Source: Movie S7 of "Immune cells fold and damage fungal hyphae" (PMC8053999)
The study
The authors film live macrophages together with the fungus Candida albicans, whose long filaments are hard to engulf, and test which receptors and cytoskeletal components of the macrophage matter in how it handles them.

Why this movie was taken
It is part of the basic description of macrophages meeting long filaments. The macrophages are mouse bone marrow-derived macrophages (BMDMs). The fungus is the C. albicans tup1Δ mutant, which lacks a repressor of hyphal development and constitutively forms long, nonaggregating pseudohyphal filaments with septa. The filaments were fixed (thimerosal) beforehand, so they are dead and cannot grow. The view is a single greyscale transmitted-light panel with no fluorescent marker. The movie represents 200 min in real time, in 181 frames; the exact frame interval is uncertain (the general methods give 2 min, one experiment 1 min). Imaging used a ×20 objective. No clock or scale bar is visible in the frames seen.

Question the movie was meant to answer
How do macrophages interact with long, non-growing fungal filaments, and what, if anything, happens to the filaments over time?

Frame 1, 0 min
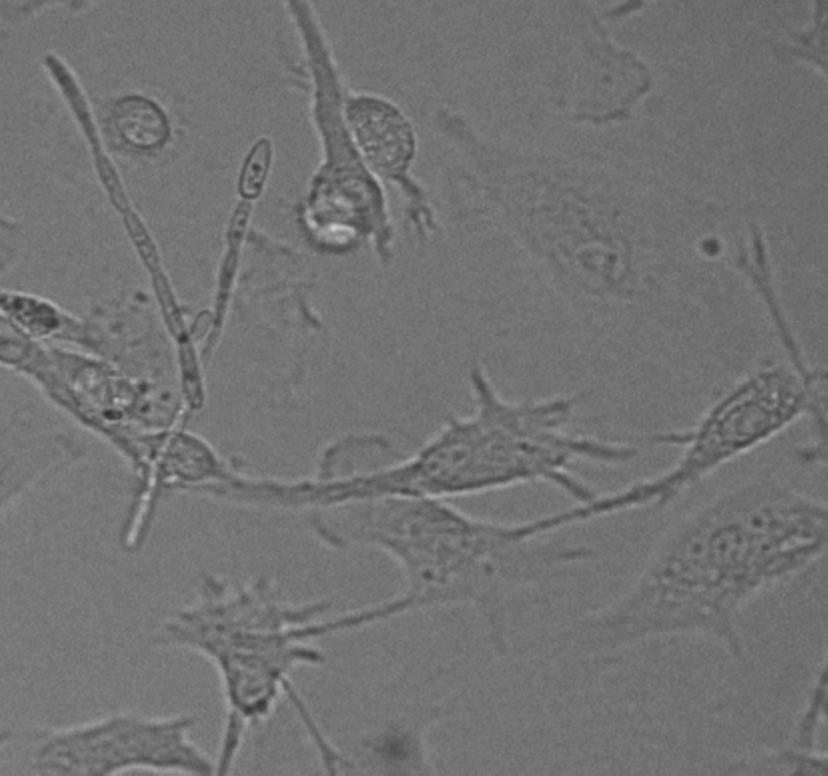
Mouse macrophages are meeting two dead Candida filaments that cross each other, each too long for an ordinary phagosome. Each tup1Δ filament is a chain of elongated cells joined end to end. One ends bluntly with a short side bud beside the crossing; the other runs past that blunt end and carries an oval cell at its tip. Narrowings at the septal junctions may let the wall bend more easily there than along each stiff cell. Fixation rules out growth, so any later movement, bending or breakage must come from macrophage forces or passive drift.

In other work, macrophages recognise fungal wall β-glucan and mannan through receptors such as Dectin-1 and integrins, then use actin to push membrane around the target and myosin to pull on it. A hypha longer than the cell can stall that process, leaving an incompletely sealed tubular phagosome gripped by an actin cuff (PMC5897098). The experiment asks what the macrophages do with such a filament.

At the start, most macrophages are adherent and polarised, with long tails, spiky protrusions or thin lamellae, while a few are rounded. Granular, vacuole-containing macrophages lie close to the crossing, and the lower end of the oval-tipped filament crosses one cell body, whereas the upper arms extend largely free. Both filaments are nearly straight, so no folding is evident. Contact has probably begun, but transmitted light cannot show whether the crossing segment is engulfed or merely overlies the cell.

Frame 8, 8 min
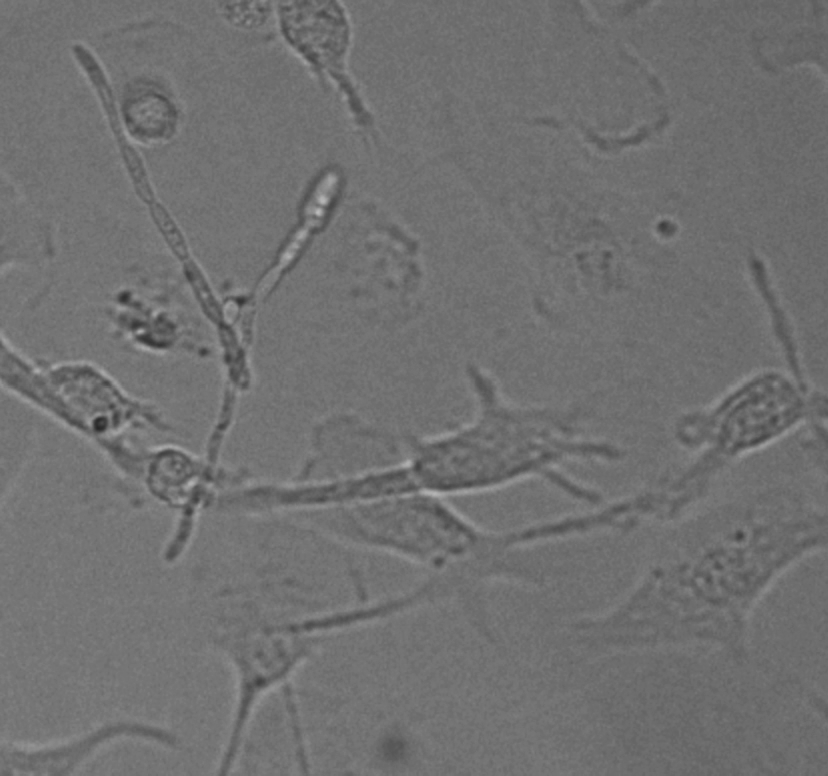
Macrophages are now shifting the filaments' positions, but no sharp fold or break is evident. Since the fungus is dead, its displacement relative to the neighbouring cells probably reflects traction from the macrophages touching it, with drift still possible. The free arm of the oval-tipped filament swings away from the budded filament, widening the angle between them, while the budded one moves little; the two are pivoting across each other. The swinging arm's shorter, brighter outline suggests it also tilts through the focal plane, so part of the widening may be projection.

The macrophage crossed by the oval-tipped filament's lower end becomes compact and rounded yet stays with it, perhaps as actomyosin contracts around an anchored segment; engulfment remains unproven. Dark granules, probably belonging to a thinly spread macrophage moving in, gather beside the crossing within about four minutes. Meanwhile, a vacuolated macrophage comes up against the oval tip at 1–2 min, then withdraws, so contact there did not become stable capture.

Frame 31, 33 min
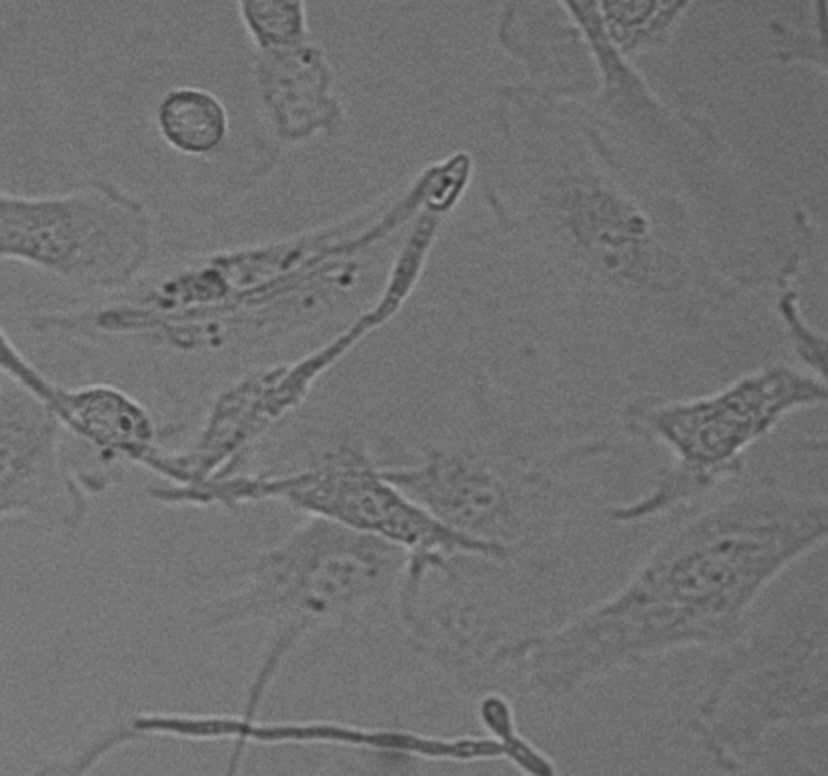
Two macrophages are now reeling in and spreading along the filaments, one each, and both filaments stay whole. By 17 min the budded filament blurs steeply out of focus over the granular macrophage, then by 19–20 min lies on the opposite side, as if levered over by an end held in that cell. From 24 to 33 min this macrophage stretches along it, while both filament ends shift toward the cell's rear, suggesting actomyosin pulling with fresh adhesion. The budded, blunt end comes to project behind the cell.

The rounded macrophage on the oval-tipped filament elongates between 20 and 24 min into a sleeve-like body, probably actin-driven cup extension, though closure cannot be judged. That filament bows shallowly beyond the cell, without folding. The two filaments now meet again near their far ends, where the oval tip lies against the budded filament. A third, branched filament, in view by about 11 min, mainly shifts and rotates, so drift is possible.

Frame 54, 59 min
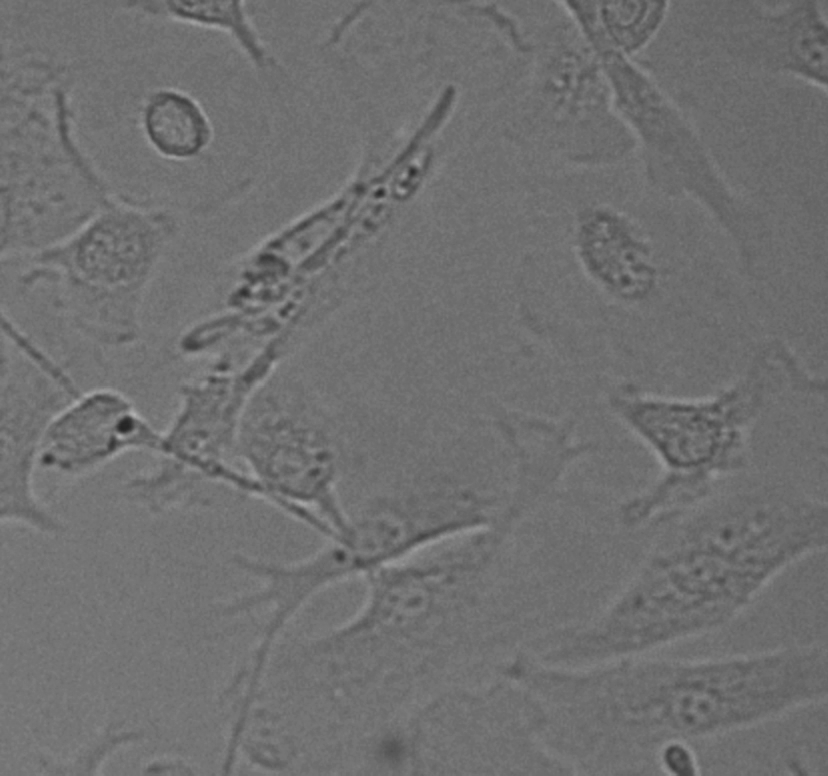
The granular macrophage makes the first sharp fold, then draws the two filaments into a tight, nearly parallel bundle. Between 37 and 38 min the oval end cell of the lower filament snaps over toward the budded filament, bending by about 120° at its neck within about a minute. The macrophage's thin, granular edge spans the gap between the filaments there, so actomyosin pulling across that sheet probably supplies the force. The bend then relaxes, to about 65° at 48 min and almost straight by 50–52 min, as the filaments are pulled together. A dead filament can therefore fold and reopen at one junction, probably a septum, without losing its end cell.

From about 42 min the V between the arms narrows, mostly because the upper, budded filament swings toward the lower one, while nearby cells stay put, so drift cannot explain it. From 47 min its far tip slides out beyond the apex as its blunt end moves the same way, so it is being turned and shifted as a fairly stiff rod. Granular cytoplasm also appears along the formerly bare lower arm, probably as a macrophage spreads down it. No break is evident. The separate branched filament leaves the field almost entirely, either pulled by unseen cells or loosely drifting.

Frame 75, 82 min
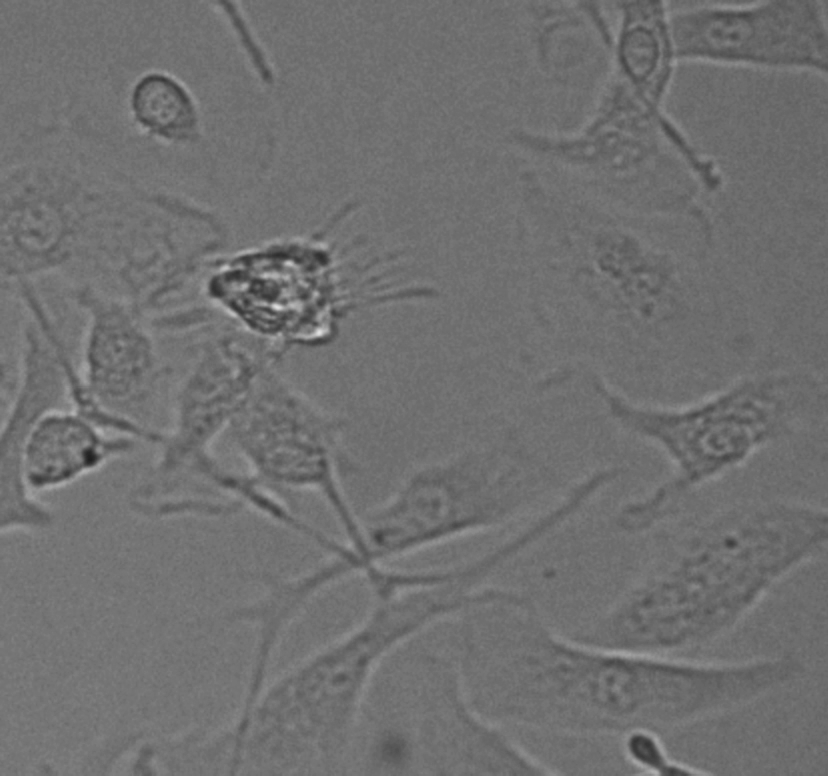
The granular macrophage now folds the bundle and contracts into a compact ball, taking over both filaments. Until about 67 min it stays stretched along the fungus, but by 70–71 min the far end is sharply kinked, with a short terminal segment turned steeply back. By 74 min separate prongs project from a shortening cell. By 78 min most visible fungal ends lie bent around or within a rounded body, and by 82 min this is smaller and highly refractile. The sharp bends are probably at septal junctions, though partial breakage at the kink cannot be excluded.

The lower arm, which ran into the macrophage below until 74 min, is gone from it by about 77 min, leaving only a faint thin strand between the cells. It was probably drawn out of that macrophage's sleeve, since its earlier spindle body shortens and stays behind. Force probably comes from actomyosin contraction between anchored segments, with the lower macrophage tugging back until it loses its hold. The fine processes left where the packing cell had extended are probably retraction fibres, still stuck to the dish. Folding would make an over-long target small enough to enclose; whether the cup has sealed remains unseen.

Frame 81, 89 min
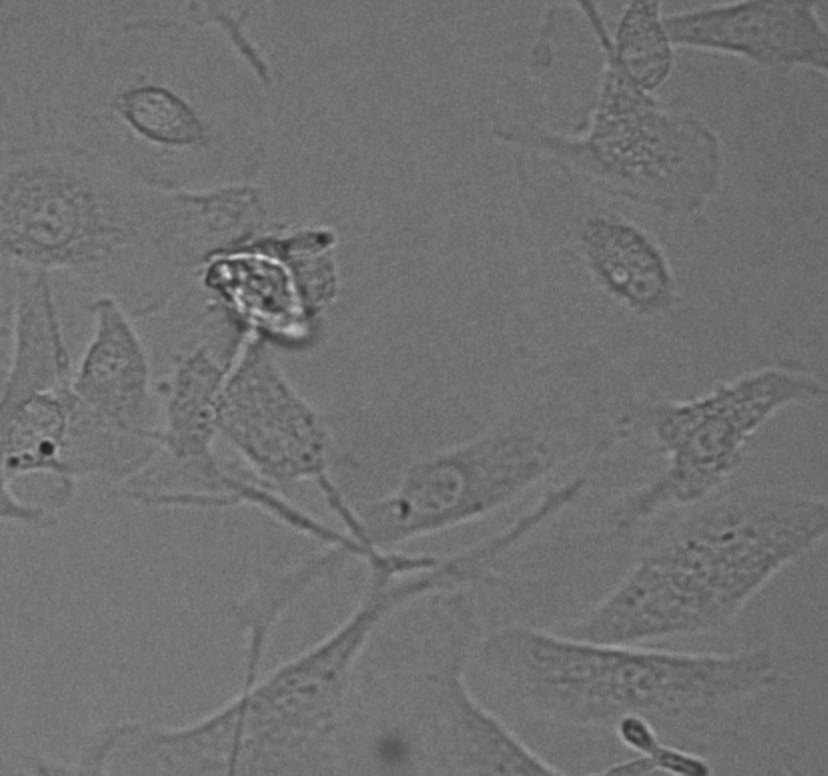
The macrophage keeps its fungal load packed in a compact, highly refractile body, and its old anchorage largely disappears. Retraction fibres on its far side shorten and fade from 84 to 88 min, probably detaching or being reeled in, with one fragment briefly stranded on the dish. Meanwhile, the thin strand joining it to the macrophages below persists, as a short stub at 83 min and clearly longer by 89 min, perhaps a membrane tether stretched and shortened between them.

Between 88 and 89 min, an arm with a dark blunt tip abruptly juts from the ball, with a thin granular sheet between it and the cell body. This could be a bent filament end springing back and stretching membrane over it, or a new lamella beginning to respread. The first would mean folding still stores elastic strain that the cell must resist. Most of the load stays packed, but sealing and breakage remain unresolved.

Nearby, a rounded macrophage flattens, so contraction is not general across the field.

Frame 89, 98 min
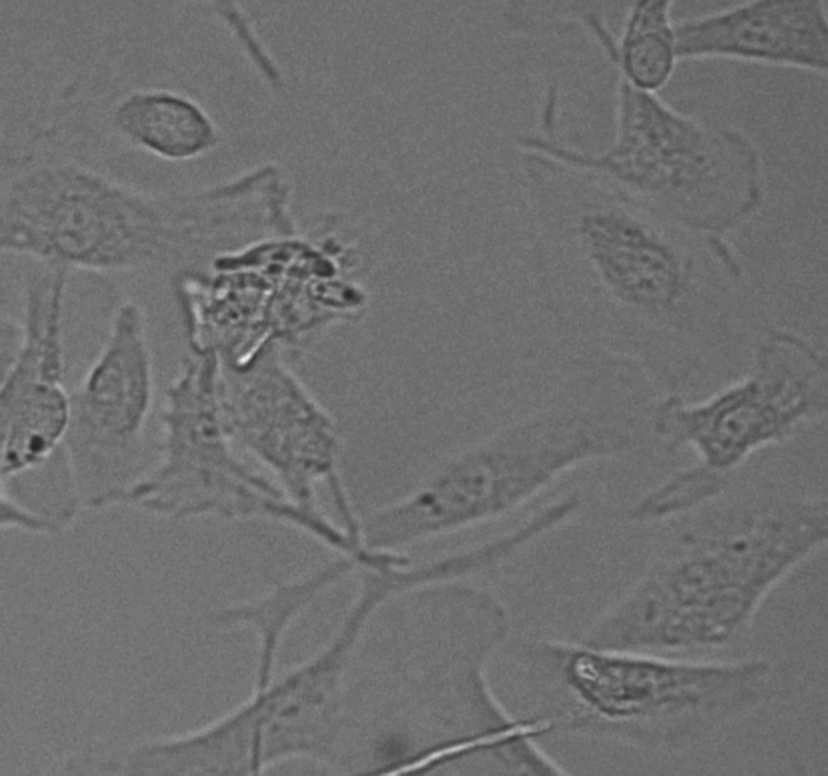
The packing macrophage now relaxes and respreads, while its fungal load stays gathered instead of straightening back out. From 92 min the bright ball opens into a flatter granular body with thin, ruffled edges, probably as cortical contraction eases and actin rebuilds lamellae. The thin process to the macrophages below fades at about 93 min, but a broader, double-edged stalk joins the same place by 97–98 min, so the cells remain or become linked again.

The jutting arm shows a walled outline and dark tip, so it was a fungal end, not just lamella. Other short segments lie at steep angles, one along the cell's upper edge and another pointing down. Their failure to recoil suggests lasting bends or breaks, probably at septa, although some may still be restrained by membrane. The protruding ends argue against complete, compact enclosure.

A second filament-folding macrophage, away from this group, engages the branched filament, now back in the field. Its forked end overlaps that cell by 92–94 min, and by 98 min a bright loop lies within a denser, narrower cell body, consistent with pulling in and early uptake.

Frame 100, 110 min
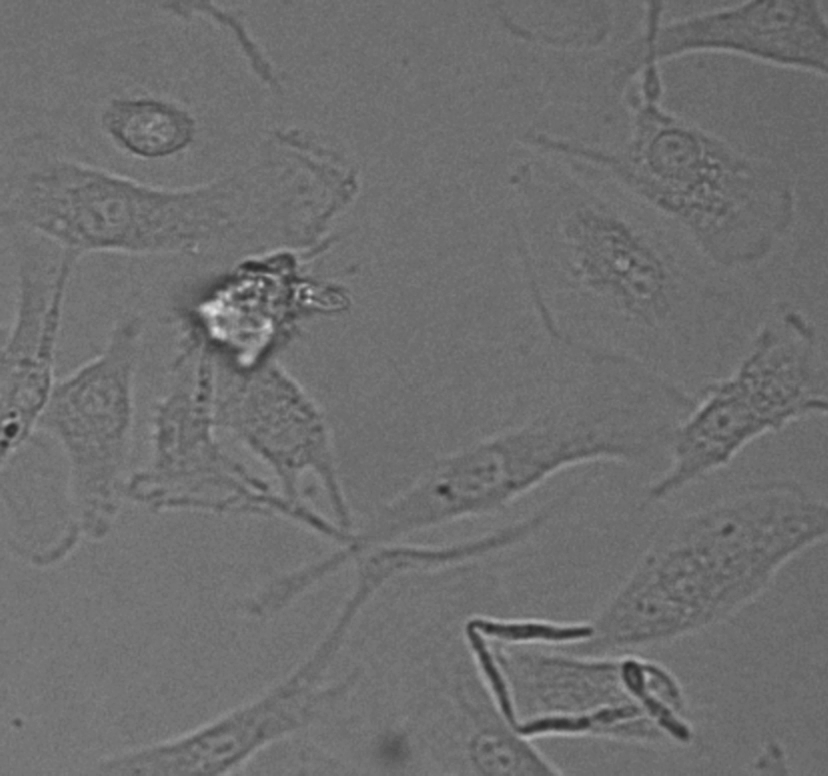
A second macrophage is now folding its filament, so this behaviour is not peculiar to the first cell. From 98 to 106 min the filament's long free arm swings round and settles into focus. Bending then comes fast: by 108 min the arm is angled sharply at the cell's edge, and by 110 min a second hinge has doubled its outer part back, leaving straight segments around the cell. The arm's combined length stays about the same from 108 to 110 min, so it folded without losing a piece, probably at septa, though cracked walls remain possible.

The macrophage grips the forked end and spreads to the middle segment, so actomyosin pulling between these sites is likely. The outermost segment shows no obvious grip, so its whip-like swing may include tugging by neighbours or drift. My "early uptake" was premature: the fork's tip still protrudes.

The first macrophage contracts into a bright ball again, with one fungal end outside, suggesting repeated rounds of packing.

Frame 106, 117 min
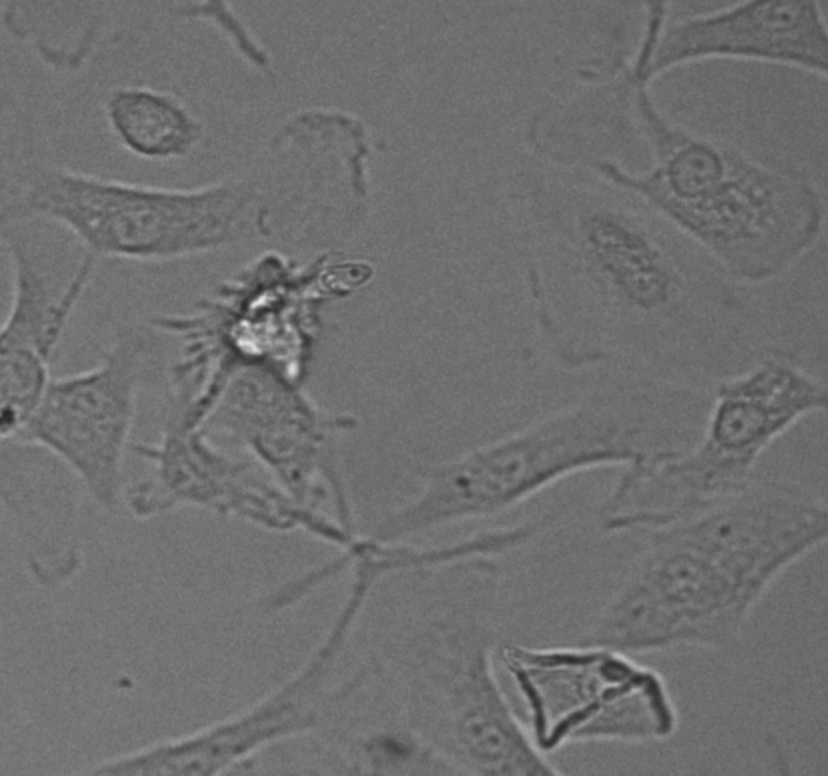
The second macrophage closes its folded filament into a compact frame. From 110 to 113 min the outer arm swings inward about its hinge until its tip meets the cell beside the fork, then the whole assembly tightens more slowly. The cell shortens and gains a bright halo as it thickens, consistent with actomyosin drawing together fungal segments held at several sites. The outer arm, which I said had no obvious grip, is now probably held at its tip too. Two sides look shorter, but their shared corner brightens and loses its dark outline, so it is probably tilting out of focus rather than breaking. The fungus still outlines the cell, so complete internalisation cannot be claimed.

The first macrophage keeps its load bunched while spikes lengthen from its far side, passing its earlier edge. They are therefore probably new filopodia, with some retraction fibres possible, since the body also shifts the opposite way. Its fungal end protrudes further, so packing has not sealed everything inside.

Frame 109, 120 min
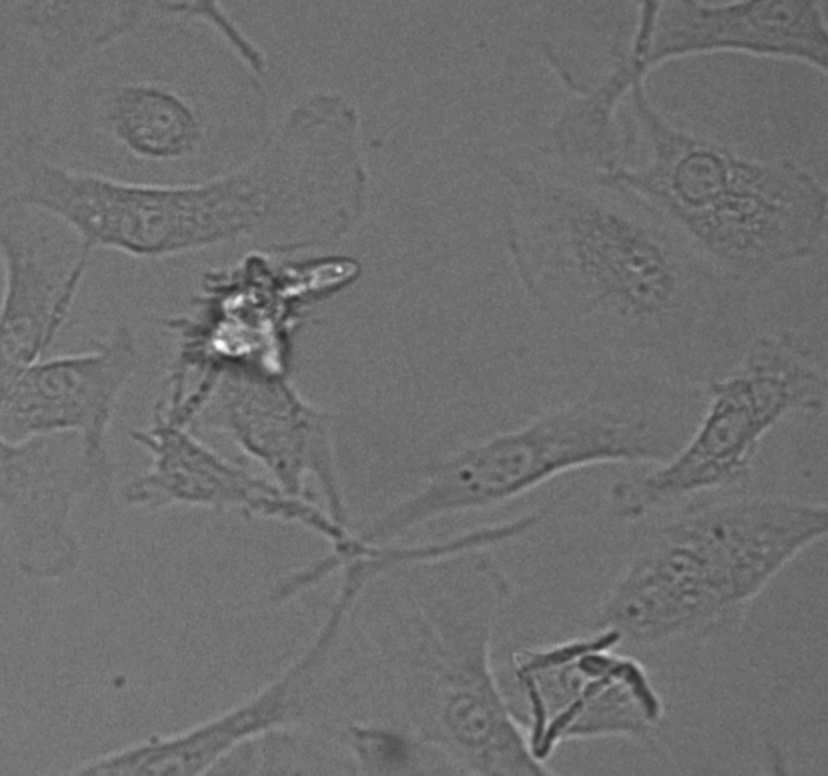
The second macrophage keeps tightening its fold, but loses hold of the outer arm's far end. Between 117 and 118 min that tip pivots off the fork to protrude beyond the cell edge, toward a neighbouring macrophage, and it is still out at 120 min. Meanwhile the hinge at the opposite corner keeps closing and the frame narrows, so contraction has not simply relaxed. The sudden release, then a hold, suggests a weak tip attachment slipped and stored bending strain opened the fold; the neighbour may also be tugging. My view that the tip was securely held now looks too strong. The arm stays joined at its corner and does not look shorter, so there is no sign of a break.

The first macrophage moves toward its spikes, which shorten while their outer tips barely shift. This fits adherent filopodia or retraction fibres giving traction, although pull from neighbours is possible. Its load stays bunched, with one fungal end still protruding.

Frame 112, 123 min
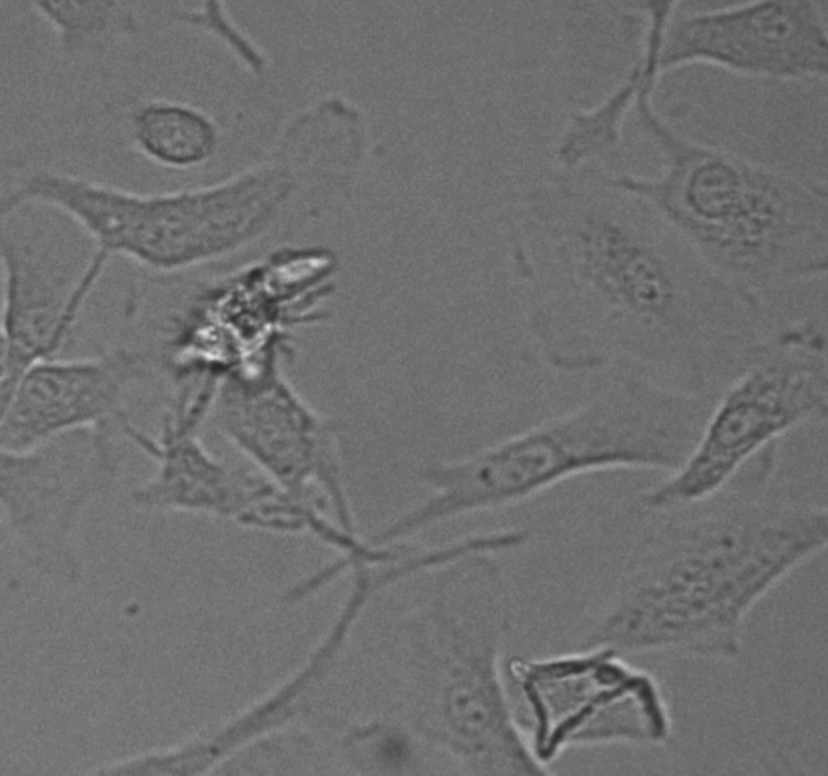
The second macrophage only partly draws back the arm that slipped. The tip protrudes toward the neighbour at 121 min; by 122 min just a short, pale end shows past the forked end, and it is still there at 123 min. The arm looks slightly shorter while its corner turns bright and loses focus, so tilting probably accounts for part of this retreat. The corner stays joined. Over 120–123 min the opposite hinge also eases open, from about 35° to 50°, so this looks more like brief slackening and tilt of the frame than a firm new grip on the tip, although membrane contact there cannot be resolved.

The first macrophage also rearranges its load, fastest between 122 and 123 min. The protruding fungal end draws inward against the lengthening body and tilts slightly out of focus, so the packed segments are probably being turned together by actomyosin. The cell body advances along the earlier spikes, whose outer tips again barely move, supporting their role as anchors. New spikes now stand out on the opposite side, either fresh filopodia or retraction fibres left as the body shifts away. Enclosure still looks incomplete.

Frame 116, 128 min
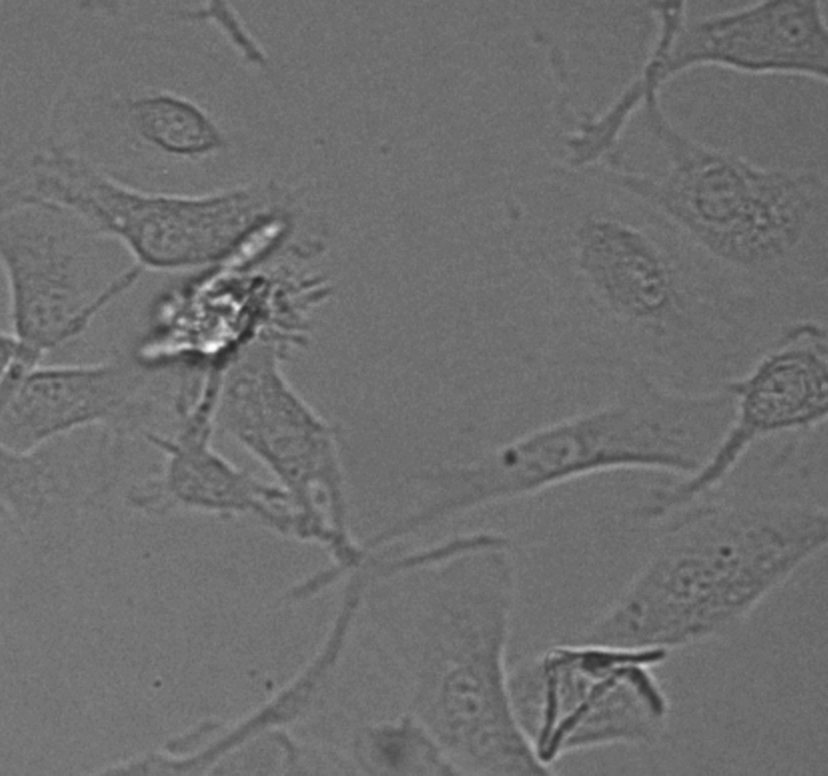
The first macrophage is turning its packed fungal load as its body moves away from the spikes. Between 126 and 128 min the protruding fungal end swings more steeply until it overlaps the neighbouring macrophage, while another pale prong, probably a second fungal end, extends from the opposite side. Actomyosin pulling on several attached segments could turn the bundle, though the neighbour may now tug too. The spikes left behind lengthen while their outer tips stay nearly fixed, favouring retraction fibres over the fresh filopodia I had allowed. Two exposed ends argue further against complete enclosure.

The second macrophage's outer arm slides out past the fork again by 124 min and projects farther by 128 min, so the partial drawing-back was brief. The lower hinge shuts again, to about 30°, while the upper one opens to about 90°, and the frame narrows without visible breakage. One bend closes as the other opens, so the overhang probably comes at least partly from pulling across the lower hinge that pushes the arm over, rather than from the elastic release I favoured earlier.

